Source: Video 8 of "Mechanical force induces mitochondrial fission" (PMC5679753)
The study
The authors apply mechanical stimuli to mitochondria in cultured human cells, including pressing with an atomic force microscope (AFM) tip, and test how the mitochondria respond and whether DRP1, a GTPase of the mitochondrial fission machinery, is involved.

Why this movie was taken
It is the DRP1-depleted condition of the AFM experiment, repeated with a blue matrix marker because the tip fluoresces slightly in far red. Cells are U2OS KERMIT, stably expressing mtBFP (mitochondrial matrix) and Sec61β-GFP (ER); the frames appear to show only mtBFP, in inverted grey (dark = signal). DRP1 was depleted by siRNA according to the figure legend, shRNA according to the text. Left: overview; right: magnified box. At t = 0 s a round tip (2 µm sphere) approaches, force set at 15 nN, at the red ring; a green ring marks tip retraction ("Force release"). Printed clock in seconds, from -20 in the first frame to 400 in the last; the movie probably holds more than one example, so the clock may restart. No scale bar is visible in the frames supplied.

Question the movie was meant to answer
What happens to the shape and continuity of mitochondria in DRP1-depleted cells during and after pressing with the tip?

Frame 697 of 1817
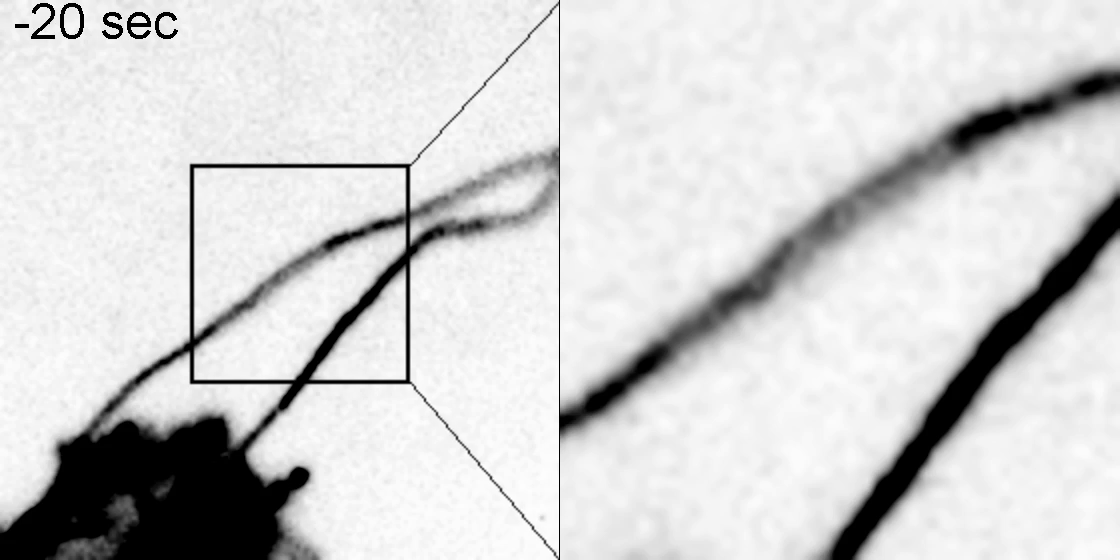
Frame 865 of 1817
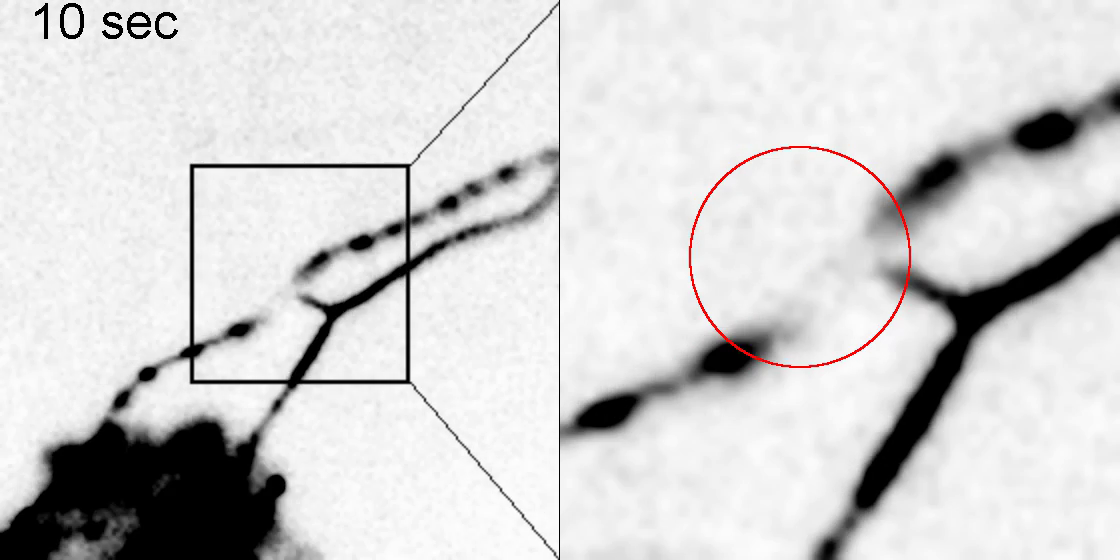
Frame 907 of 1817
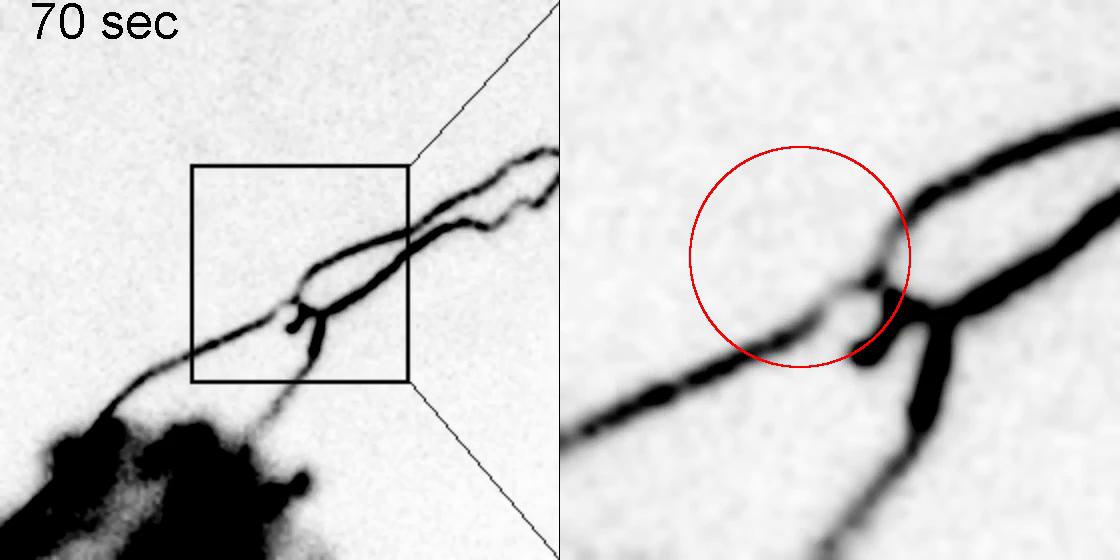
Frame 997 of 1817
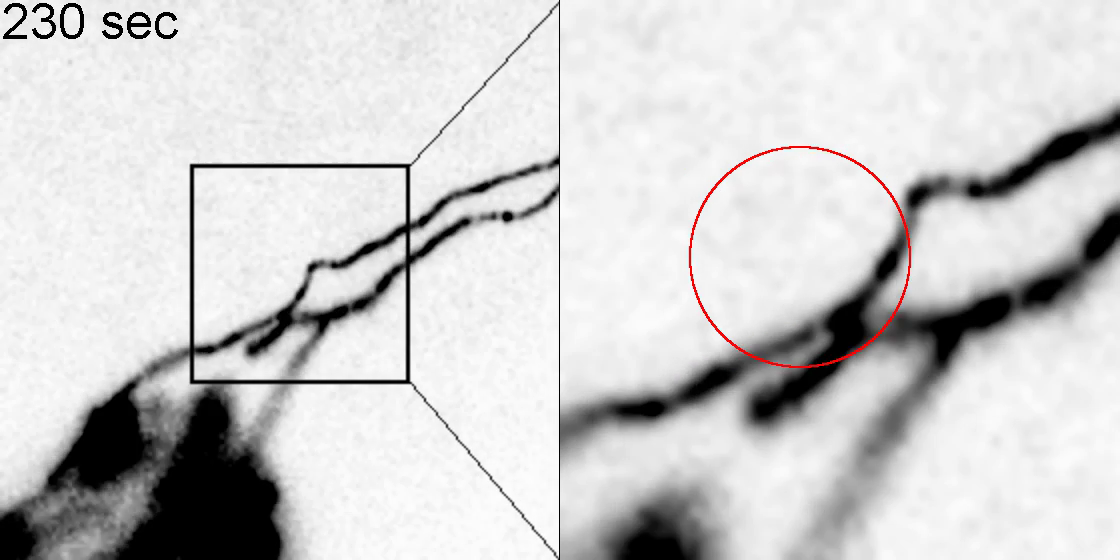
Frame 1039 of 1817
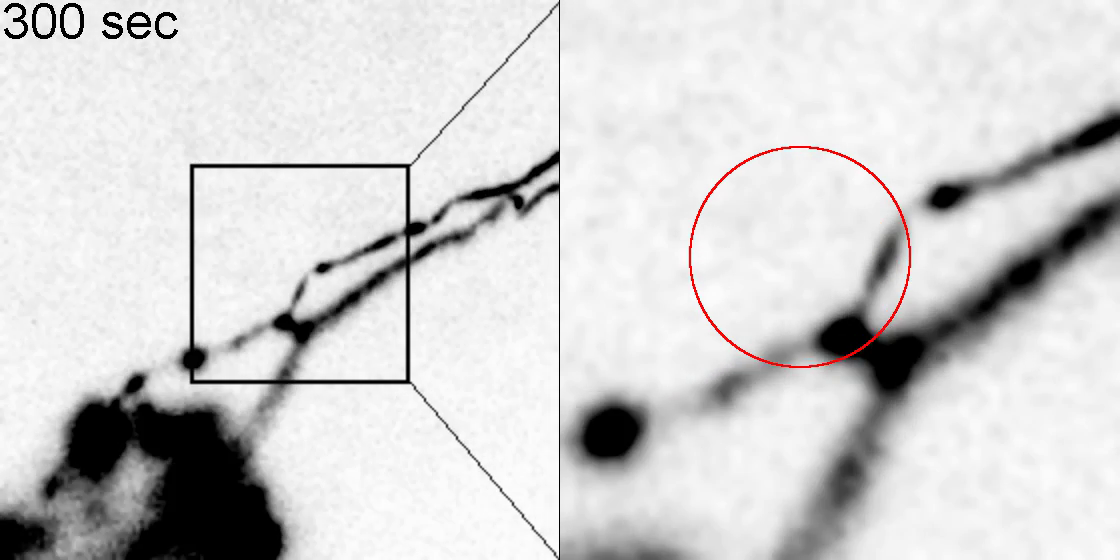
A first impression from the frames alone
The final matrix path may be a bypass through the neighbour's branch rather than the original tubule. Seen: before pressing, the tubule runs straight through the middle of the contact. At 0-10 s that line empties of mtBFP. By 10 s the thick neighbour has put a branch to the ring's edge. At 50-100 s the far flank reaches the branch tip by a pale vertical link, and the flank near the clump reaches the same node by a thin loop. The filled path at 210-230 s turns through this node. Inference: the original tubule may have slipped to the edge of the contact. Alternatively, it may have been severed or emptied, with continuity rebuilt by fusion of both flanks to the branch. The second reading would mean that final continuity is not evidence of no scission, because unopposed fusion in DRP1-depleted cells could hide a break.

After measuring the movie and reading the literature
Pressed mitochondrion thins, shifts and refills beside neighbour
In one pressed mitochondrion of a cell lacking the fission protein DRP1, a faint matrix connection is left in the first 20 seconds and the tubule later refills bent around the contact beside a neighbour, so a break rejoined through the neighbour is not needed, though it cannot be fully excluded.

The decisive tests, an outer-membrane marker in this cell and a matrix label confined to the neighbour, cannot be run on this movie. What follows rests on one event and a matrix dye.

When the AFM tip pressed a tubule in this DRP1-depleted cell, the matrix dye thinned under the ring and the tubule ended bent around the contact edge, meeting a branch of its neighbour. The geometry is as the first reader described. The question was whether the tubule was cut and rebuilt through that branch.

One statement needs correcting: the direct line does not fully empty. A pale trace exceeded every one of 200 matched background paths at 9 of 9 time points from 0 to 80 s. A blur test narrows what this means. Light from a real free tip fades to background within about 30 px. At 0, 10 and 20 s the thread lies 48-67 px from bright signal and still reads 28-39, so ordinary tip blur does not explain it, although the flank ends look softer in some of these frames. At 30-70 s the ends are so close that their blur alone could fill the gap. Continuity is therefore supported when the gap was widest and not shown in that window. The signal then rises to 87.5 at 80 s. In one control fission the measure fell to background, but it also dipped there briefly beforehand.

Bending round the contact with an unbroken outer membrane is clear in 2 of 4 examples of Video 7; break-and-bypass is recognised in 0 of 4. Control cells show annotated fission in 6 of 6 examples of Video 6. Later in the present event the flanks run into each other and the neighbour joins by a pale side link.

Whether the neighbour fused or only touched is unknown. It moved about 0.4 ring diameters toward the contact in 10 s, and the tubules already converged elsewhere before pressing; a tether is inference. Saturation prevented a transfer test.

The paper prints this cell with an arrowhead on the pale link as thinned and describes retained connection despite matrix loss. Fission followed by fusion is known, and force can produce matrix-free tubules. What remains is an undiscussed branch in one event. Separately, the near flank lost its visible link to the clump at 340-350 s, away from the tip; fission or withdrawal cannot be told apart. The bypass is possible, about 1 in 10, and of low interest.

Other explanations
1. Severed and rejoined through the neighbour's branch: about 12%. For: both flanks and the branch meet at one node, and a break at 30-70 s is not excluded by the thread. Against: thread present at 0-20 s, when the gap was widest; 0 of 4 outer-membrane examples show it; later path does not need the neighbour.
2. Severed, then the two original flanks rejoined directly, without the neighbour: about 8%. For: same gap in proof at 30-70 s. Against: same thread at 0-20 s; steady refilling.
3. Thread is only blur, out-of-focus light or tip fluorescence, so the matrix gap was complete: about 10%, overlapping with 1 and 2. Blur of sharp tips is rejected at 0-20 s but not at 30-70 s.
4. Intact tubule with true fusion to the branch, versus intact tubule merely overlapping it: both compatible with the best reading and not separable; saturation (maxima often 244-255) and focus changes spoiled the transfer test.

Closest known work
Nearest: PMC5679753 (source, opened): same cell, thinning without fission, continuity under DRP1 loss. Left over: the neighbour's branch at the node, an undiscussed detail seen in 1 event.
PMC10998583 (opened, passages): tensile force can draw out tubules with outer membrane but no matrix; that fission depends on DRP1/MFF. Same: loss of matrix signal is not a break. Differs: motor pulling, not pressing.
PMC3359327 (opened, passages): fission followed by fusion is common, including re-fusion together with another mitochondrion. Same in kind as the proposed bypass. Differs: spontaneous; no DRP1 depletion in the passages read.
PMC7478960 (abstract only): kinesin-driven mitochondrial tubulation, relevant to the moving branch. No AFM case of a break hidden by fusion appeared in searches 28-30, 35, 36.

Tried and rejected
Matrix transfer by intensity of the arms: spoiled by saturation, focus and arms sharing a line section. Background block statistics in a check: regions contained mitochondria, not used. Claim of thread continuity through 80 s: narrowed to 0-20 s plus the joined path at 80 s after the blur test. Path offset as sliding: confounded by drift. No valid matched null for the pre-press frame. The later loss of the link to the clump cannot be told from a tip withdrawing off the clump.

